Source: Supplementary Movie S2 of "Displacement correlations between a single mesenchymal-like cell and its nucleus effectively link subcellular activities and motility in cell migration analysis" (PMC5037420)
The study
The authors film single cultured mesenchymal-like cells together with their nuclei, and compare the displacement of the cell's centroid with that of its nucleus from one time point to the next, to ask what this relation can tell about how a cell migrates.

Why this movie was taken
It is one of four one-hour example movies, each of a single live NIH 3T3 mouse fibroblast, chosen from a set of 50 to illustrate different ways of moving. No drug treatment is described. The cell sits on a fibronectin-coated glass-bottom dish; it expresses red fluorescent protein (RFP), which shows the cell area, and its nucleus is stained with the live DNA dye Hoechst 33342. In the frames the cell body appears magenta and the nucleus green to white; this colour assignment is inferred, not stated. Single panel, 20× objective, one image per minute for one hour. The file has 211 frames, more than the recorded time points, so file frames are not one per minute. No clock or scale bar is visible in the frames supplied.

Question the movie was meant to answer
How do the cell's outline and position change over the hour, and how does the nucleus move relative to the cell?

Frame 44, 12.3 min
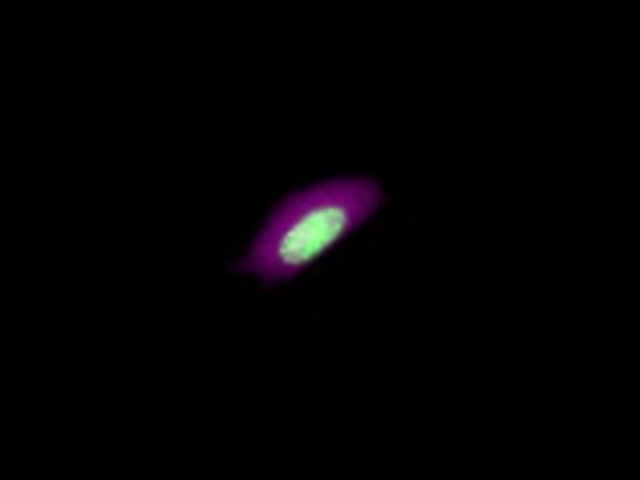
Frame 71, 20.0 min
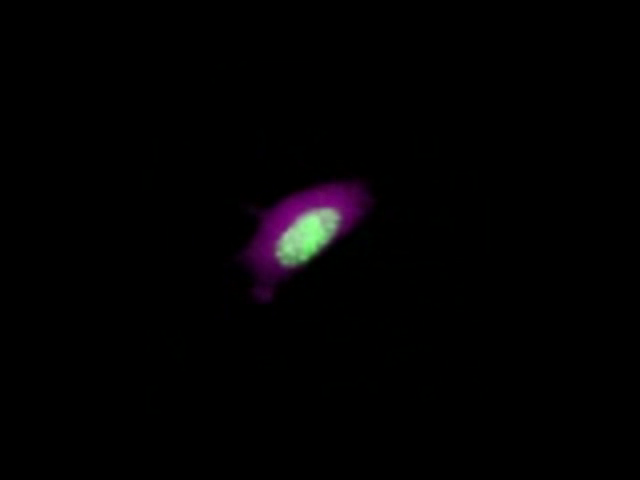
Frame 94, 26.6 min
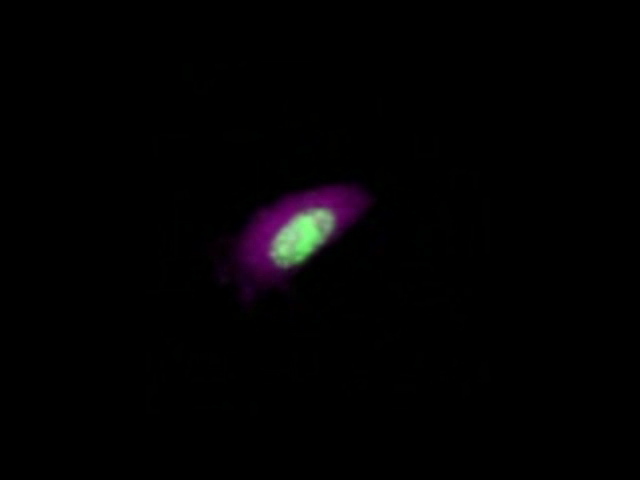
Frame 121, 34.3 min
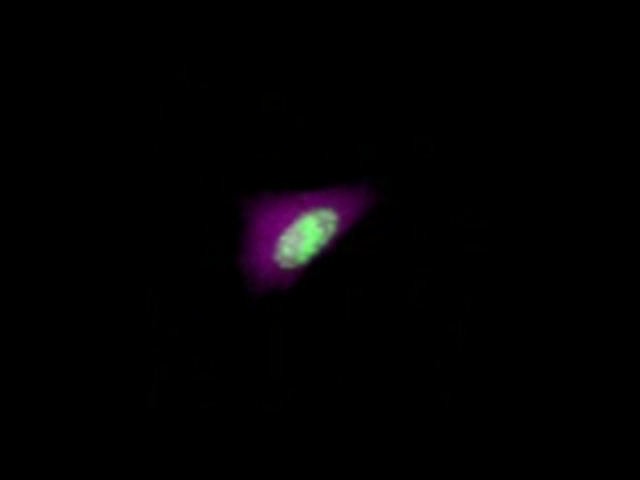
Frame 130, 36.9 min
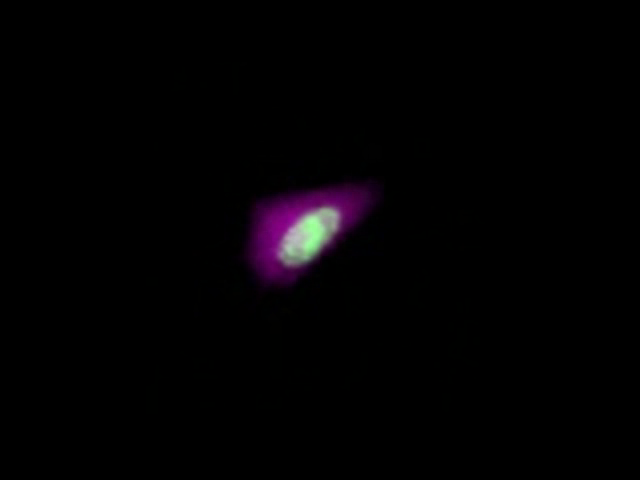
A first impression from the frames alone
Later protrusions return close to places the cell had already reached and abandoned. Seen: the front process nearest the nucleus-hugged flank ends at almost the same place in the field at about 27-31 min and, after withdrawing, again at about 41-53 min. The front tip nearer the crescent flank occupies neighbouring positions at about 7-12, 24-27 and 46-51 min, drifting somewhat between visits. The process at 7 min appears as a nearly detached spot at almost full length, and its link to the body becomes visible only later. Inference: very thin attached processes or residual adhesions may persist below RFP detection after an apparent withdrawal and be refilled. 'Failed' fronts would then be a spatial memory that biases the next protrusion, and the RFP outline would miss part of the cell. Chance reuse, because the tapered end simply keeps facing that way, is the main rival.

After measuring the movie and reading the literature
Repeated protrusions shift along with the cell
One crawling fibroblast pushed out thin processes again and again from the same two directions at one end, but the spots they reached on the dish shifted as the cell moved, so a memory left on the surface is not supported, though it is not excluded either.

The fibroblast in Movie S2 keeps probing from one tapered end. With the RFP channel brightened, two arms appear repeatedly: one at about 7-11, 23-28 and 46-54 min, the other at 18-31 and 41-54 min. Both withdraw between visits. That part of the reader's observation is seen.

'The same place' is looser. Left tips lie 10, 16 and 23 pixels apart, with a nucleus about 75 pixels long. The lower tip begins its second visit within 5 pixels of the first and then drifts, so medians over the reader's windows differ by 13-14 pixels.

A mark on the dish should make tips coincide best in dish coordinates. Instead all four pairs coincide better relative to the nucleus, 2-5 pixels at peak extension. This holds at three thresholds and in three of four pairs at the fourth, where the faintest process is lost. These are only three revisits in one cell. The nuclear long axis is not the reference: correcting for its rotation makes agreement worse.

The other movies give mixed support. My first event test favoured the nucleus by design, so I repeated it symmetrically. Movie S5 agrees in 37 of 43 revisits, with a small margin (12.3 against 14.7 pixels). S3 (7 of 16) and S1 (2 of 7) do not; S4 has no revisits. I therefore claim the effect for this cell and S5, and not for fibroblasts in general.

While a process is out, its tip is steadier in the dish than relative to the nucleus in 4 of 5 visits. That fits ordinary anchoring. It does not show memory after withdrawal, but it is the step from which such a memory could arise.

No retained process is seen. The display clips its background to zero, so dark gaps mean little alone. In frames 131-133 a glitch lifts the background, and the vacated sites are no brighter than places equally far from the body. A fibre below about a tenth of visit brightness would be missed. The 'detached' spot at 7 min joins the body within a few frames; compression and blending suffice.

Untested: stage drift, because no bead is visible here, and any cause, because there is no adhesion, membrane or Golgi marker.

The paper plots this cell's outlines and occupancy and does not analyse revisits; Fig S2 concerns another quantity. Protrusion fixed to internal organisation is known in RPE1 cells (PMC8963884), and deposited footprints that attract cells are known in MDCK cells (PMC8257581). The first fits better here, at about 0.6.

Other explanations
1) Substrate memory or retained thin fibres. For: dish distances are below random emission, the lower tip starts 4.6 px from its first site, tips look anchored while extended in 4 of 5 visits, and S5 dish distances are below those after permuting offsets in time (p 0.005-0.015), although slow change of direction alone would do that. Against: dish agreement is worse than nucleus-frame agreement in this movie and S5; S3 and S1 dish distances are not below the permuted null (p 0.18-0.96). Between visits the lower site reads 0.0-0.2 at 33-37 min (15.4 at the visit) and, in frames 131-133 where the display is lifted above clipping, 3.7 against 3.5 in a ring equally far from the body; left site 2.0-3.5 against 2.5-3.0. Limit: block noise is about 1.1 grey levels, so about 10% of visit brightness or a sub-resolution fibre would be missed. Probability 0.15.
2) Chance reuse because the tapered end keeps facing that way, with no favoured arms. Against: uniform-arc null. For: three revisits, sectors chosen afterwards, S3 and S1 at chance. Probability 0.2.
3) Stage drift displacing a true dish site: not testable here; S3's spot stays within localisation scatter, but the early 17 px jump shows shifts occur. Probability 0.05.
The 7-min spot: clipping, block coding and blending suffice; a bulbous tip on a faint neck remains possible.

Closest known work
Nearest opened: PMC8963884 (introduction and first Results): in 17 RPE1 cells, sustained protrusion stays in front of the Golgi along the Nucleus-Golgi axis. Same: protrusion recurs in a direction fixed to the cell's internal organisation. Differs: averaged protrusion activity, 5-min frames, Golgi marker; no return distance of withdrawn tips in the part I read. The authors add that the initial axis does not predict escape direction.
PMC8257581 (opened by passages): MDCK cells on micropatterns deposit footprints with fibronectin and laminin that attract them back. Same idea as the reader's interpretation; differs in acting over whole-cell trajectories for hours, on patterns.
PMC3914813 (abstract only): lamellipodia repeatedly appear and retract. PMC4167701 (abstract only): filopodia adhesions mature with local lamellipodium cycles in rat embryo fibroblasts.
Left as new: only the return-distance comparison, dish against nucleus, in one NIH 3T3 cell plus S5.

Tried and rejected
Four thresholds and three reference frames: nuclear long axis rejected; body centroid close to nucleus. Random-arc null. Residual signal between visits, including lifted frames: none, with stated sensitivity; the same measure sees the visits. First event test rejected because it paired by nuclear angle; redone symmetrically, S5 keeps its direction, S3 and S1 do not. Claim that tips move with the nucleus during a visit: dropped, 4 of 5 visits are steadier in the dish. Micrometre scale not used.

